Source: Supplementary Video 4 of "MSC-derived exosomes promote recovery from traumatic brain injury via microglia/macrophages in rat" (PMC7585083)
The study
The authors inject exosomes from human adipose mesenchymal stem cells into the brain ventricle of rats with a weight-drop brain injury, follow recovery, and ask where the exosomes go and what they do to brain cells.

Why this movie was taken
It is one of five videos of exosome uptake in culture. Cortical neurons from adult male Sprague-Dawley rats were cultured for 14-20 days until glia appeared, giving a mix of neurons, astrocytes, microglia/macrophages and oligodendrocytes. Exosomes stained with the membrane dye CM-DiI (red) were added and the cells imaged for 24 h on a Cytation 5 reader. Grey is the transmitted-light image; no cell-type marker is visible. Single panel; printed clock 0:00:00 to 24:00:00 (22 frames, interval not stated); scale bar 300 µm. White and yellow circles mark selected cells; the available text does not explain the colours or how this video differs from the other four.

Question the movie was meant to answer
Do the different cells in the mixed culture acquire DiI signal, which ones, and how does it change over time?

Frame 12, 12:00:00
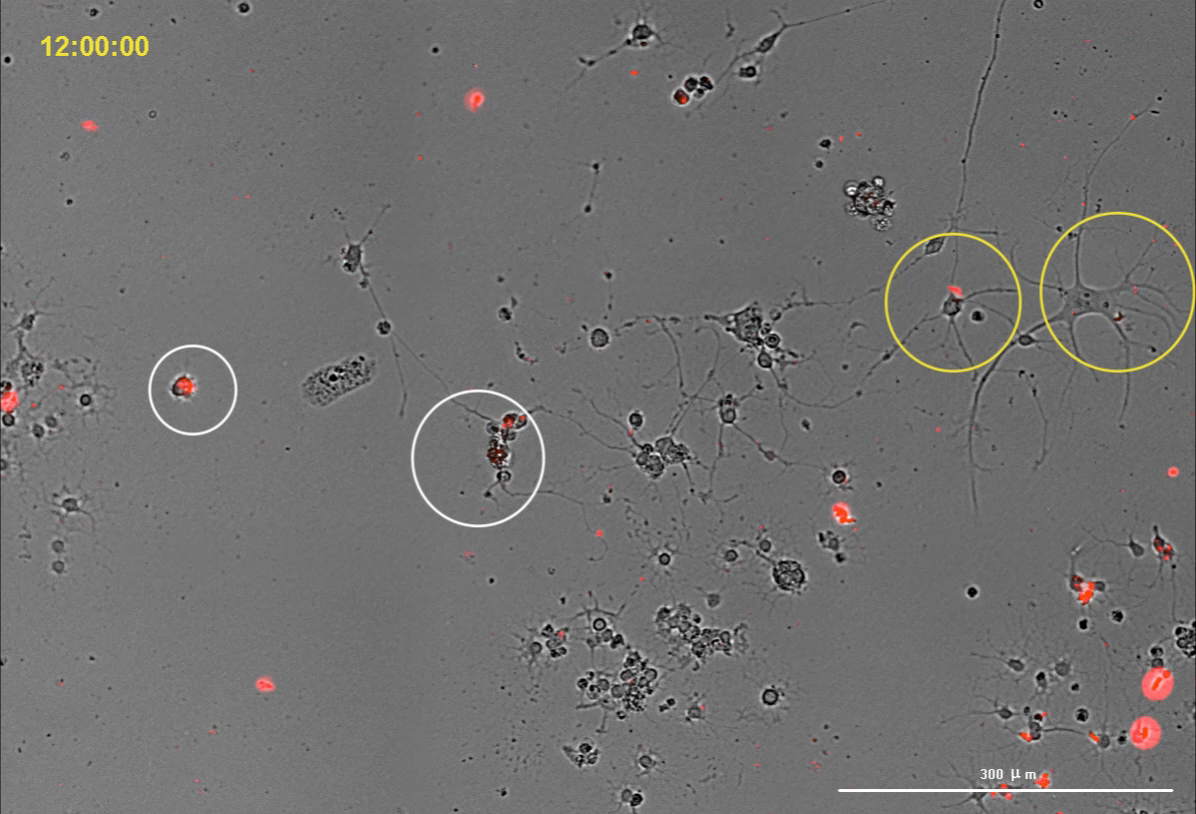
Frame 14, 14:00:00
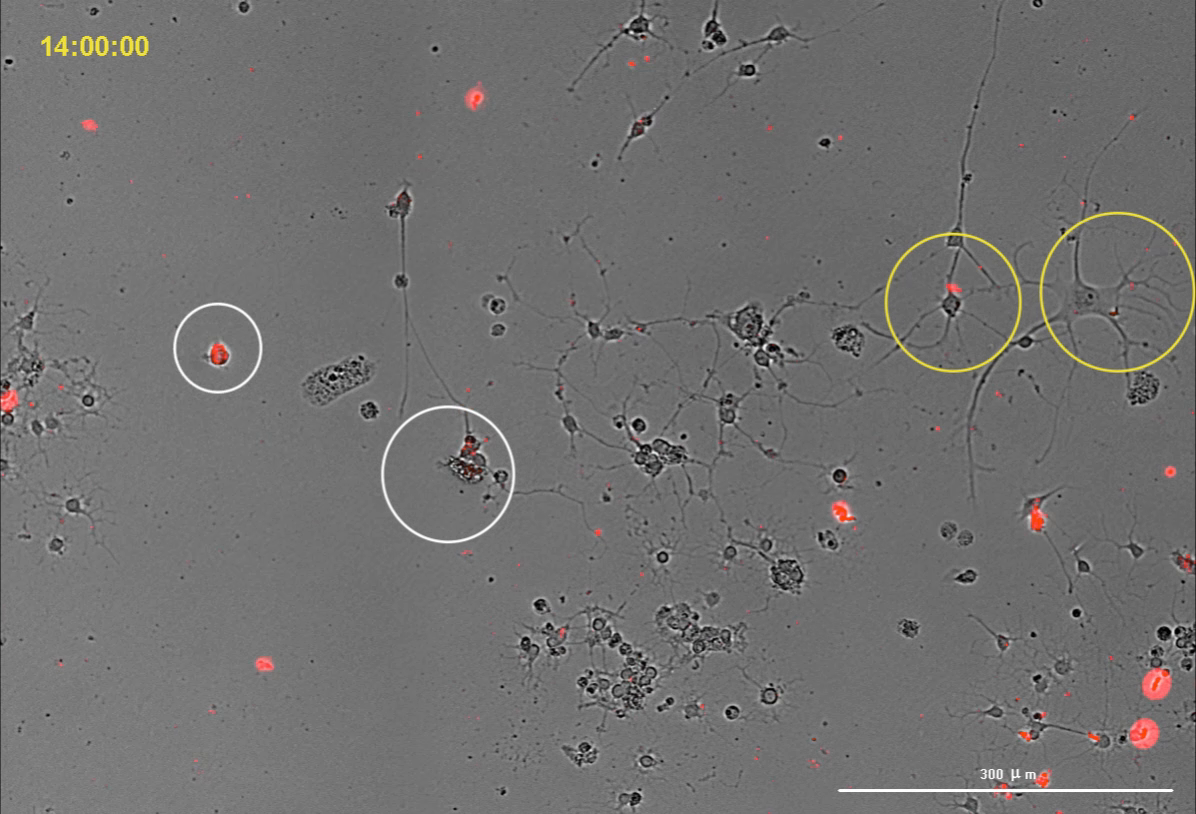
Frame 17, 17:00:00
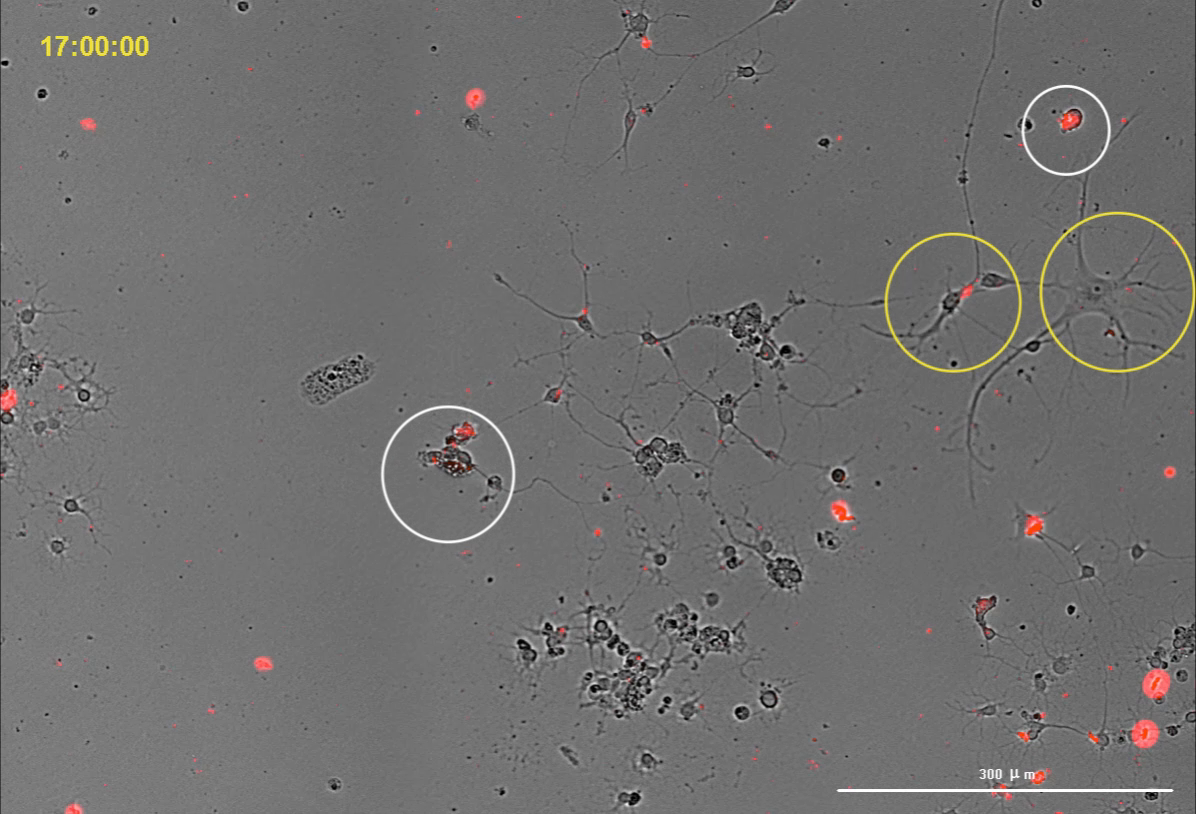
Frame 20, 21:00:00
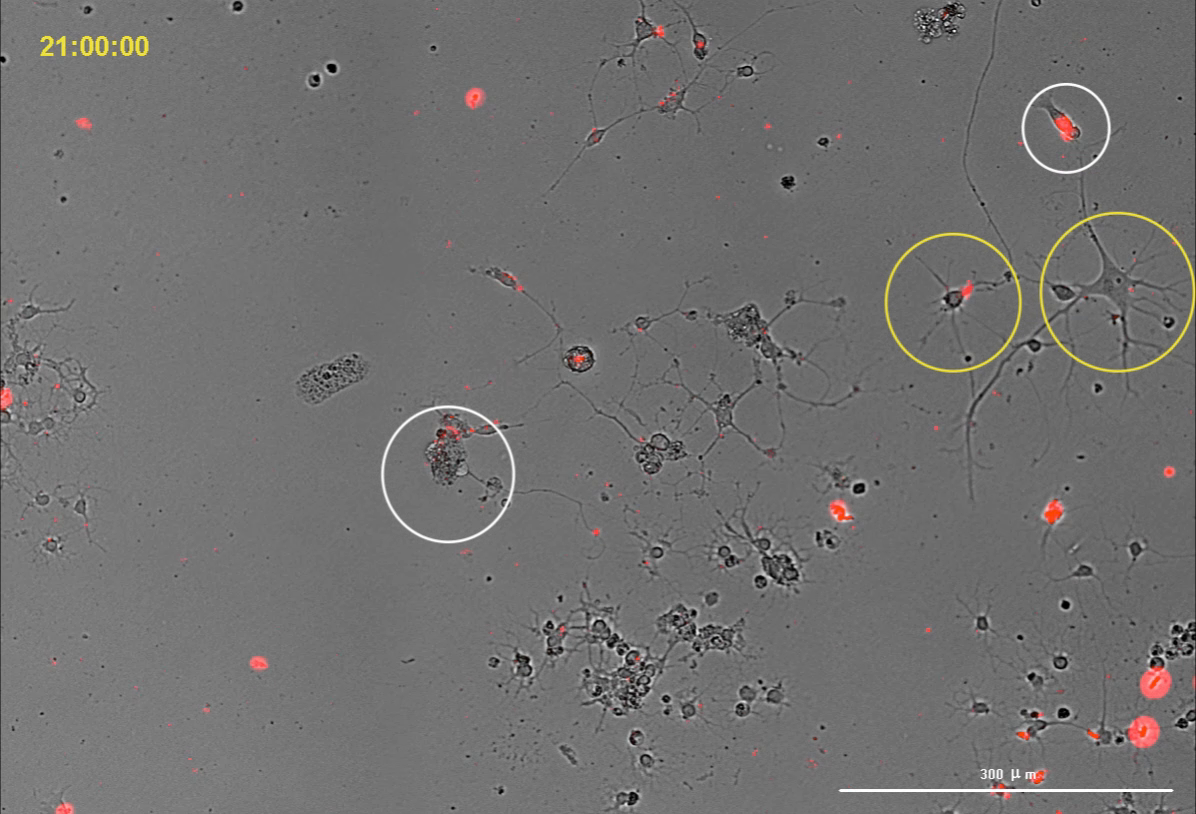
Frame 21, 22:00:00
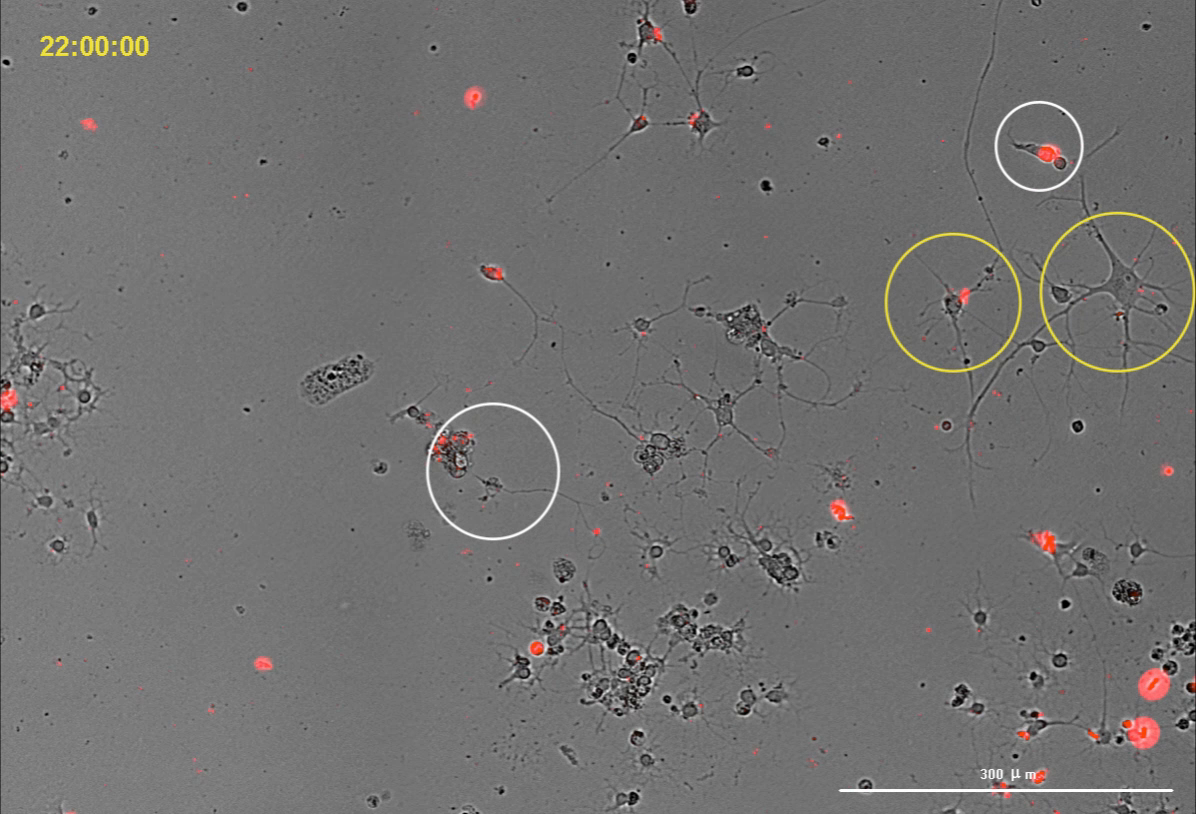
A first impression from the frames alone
Branched cells appear to reel distant deposits in to the soma. Seen: near the top two deposits approach a multipolar cell, and by 17 h one larger deposit sits at its soma edge. Centrally, a deposit that had been still on a branch for hours ends against a soma by 15 h. Nearby uncollected aggregates stay put, so drift is a poor explanation. Inference: processes catch particles and pull them inward, by retraction or by surface transport along the process. Established: cells can surf or pull bound particles along filopodia toward the cell body. The long still period before movement is unexplained and suggests that a trigger, such as a change in arbor shape, is needed.

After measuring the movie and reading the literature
Some dye clumps creep toward cell bodies
In hourly images of a mixed brain-cell culture given dyed stem-cell vesicles, five hand-tracked dye clumps at four cells moved about 15-30 micrometres toward a cell body that was not approaching them, but in the second example first reported the cell body did half or more of the moving, and counts over all clumps show no significant general pull inward.

The first reader proposed that branched cells reel in distant dye deposits. What cannot be tested here comes first: no cell marker, membrane label, inhibitor, bead or dye-only control exists, and frames are an hour apart, so mechanism, cell type and vesicle specificity are open. The one population test available, for a general inward pull, was not significant.

One of the two examples holds. At the top, a clump rests from 10 to 13 h while the cell body backs away, then closes from 36.8 to 11.4 µm by 17 h; its own motion gives 23.2 µm and the cell body's 2.2 µm. A second clump waits an hour and follows. The field is stable and the one neighbour tracked moved 0.7 µm. The final clump is brighter than its parts on a near-saturated display, so a simple merger is not shown. Neither clump lies on a visible process: reeling along a process is inferred.

The central example is mixed. The gap closes by about 28 µm from 12 to 15 h, about 21 µm from the cell body and 7 µm from the clump, or about 14 and 12 µm counted from 13 h (positions). The cell body then continues onto the clump. This largely meets the reader's own refutation.

Three more clumps chosen by eye at three cells move inward without help from the cell body, one of them along a visible process; one has a 2 h gap at the key step. Two of four other videos have a similar case; Videos 1 and 2 do not support it. Over four mixed cultures, 8 of 59 automated pairs moved inward by more than 8 µm and 2 of 59 outward (p=0.11; time-reversed 2 of 64). Single steps are unbiased: 30 v 33 here, 113 v 91 pooled, p=0.14. The detector misses the top case, so these nulls are weak, but they do not support a general rule.

The best reading is that a few process-bearing cells carry large clumps inward. The objects are several micrometres wide: aggregates or stained debris rather than single exosomes. The net 0.1 µm/min is about 20-fold below viruses on filopodia, but brief fast runs could hide between frames.

The paper's text passages, Figure 4 and Supplementary Figure 2D give only total or endpoint dye by cell type. The nearest opened work shows large vesicles moving on neurons, some toward the cell body with stop-and-go, so rest before movement needs no new trigger. This is a new setting for known behaviour, of low to modest interest.

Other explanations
1. Soma motility toward a clump: accounts for half to three quarters of the central approach and most of two other automated approaches in this movie (soma 9.4 and 12.1 µm). Against in the top, low, cluster, yellow, Video 3 and Video 5 cases, where soma motion is about 2 µm or less or negative. 2. Chance: random clump motion plus selection of inward cases; for, none of the pooled tests is significant and the cases were picked by eye; against, D1 approaches in four successive intervals and the low clump over about 9 h. About 25% as an account of the set. 3. Sweeping by a branch or unseen lamella as the arbor changes, not motion along a process; for, D1, D2 and the Video 3 clump lie off visible neurites. About 30% as a sub-version of the best explanation; not resolved from it. 4. Replacement (old clumps lost, others landing at the soma): for, hourly frames, sudden appearances and extra red at frame 17; against, stepwise approach. About 12% for the top case. 5. Drift or stage shift: against, field shift about 1 px and one static neighbour 0.7 µm. About 3%.

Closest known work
Nearest, PMC8275823 (opened, passages): large astrocyte vesicles move on the surface of hippocampal neurons, some toward the cell body with stop-and-go motion; the motion is tied to a surface receptor and actin. Same: vesicle-scale objects moving on neural processes, with pauses. Differs: single vesicles placed by optical tweezers, seconds-scale imaging, mean maximal distance 9 µm; here hourly frames, µm-wide DiI clumps, 15-30 µm, unidentified cells. Left as new: only the setting (stem-cell exosome/DiI clumps in mixed culture over hours) and, if real, gathering of clumps not on a visible process. PMC2518865 (opened, passages): HPV-16 carried along filopodia at 2.2 µm/min by actin retrograde flow, with pauses; HeLa cells, about 20 times faster than our hourly net. PMC6427835 (opened, passages): microglial filopodia/lamellipodia extend and retract with myelin debris; no rest phase in what I read. Exosome filopodial surfing: tried as PMC5084269 from memory, not in the open collection, so a lead only. PMC12803517: search hit only.

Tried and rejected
Central example as clean reeling: rejected, half to three quarters of the approach is soma motion, though the clump itself hopped about 15 µm once. My first wording, that this clump hardly moved, was too strong. Two-into-one merger: not supported by summed red. Inward bias of steps: main 30 v 33; Video 3 20 v 18; Video 5 19 v 18; Video 1 17 v 29 (away); Video 2 44 v 25, p=0.029 uncorrected, which does not survive correction for five movies. First arrival detector: missed the visible top case and gave identity switches, so its counts are not used. Sustained-track test: forward approaches over 9 px 10 of 59, time-reversed 5 of 64; it also misses D1, so its nulls are weak; it finds the low-cell case, but the second main hit (936,279; frames 19-22) was not checked by eye. Seeded central soma track in a check: discarded because it stays with the wrong one of two close somata; a check used.

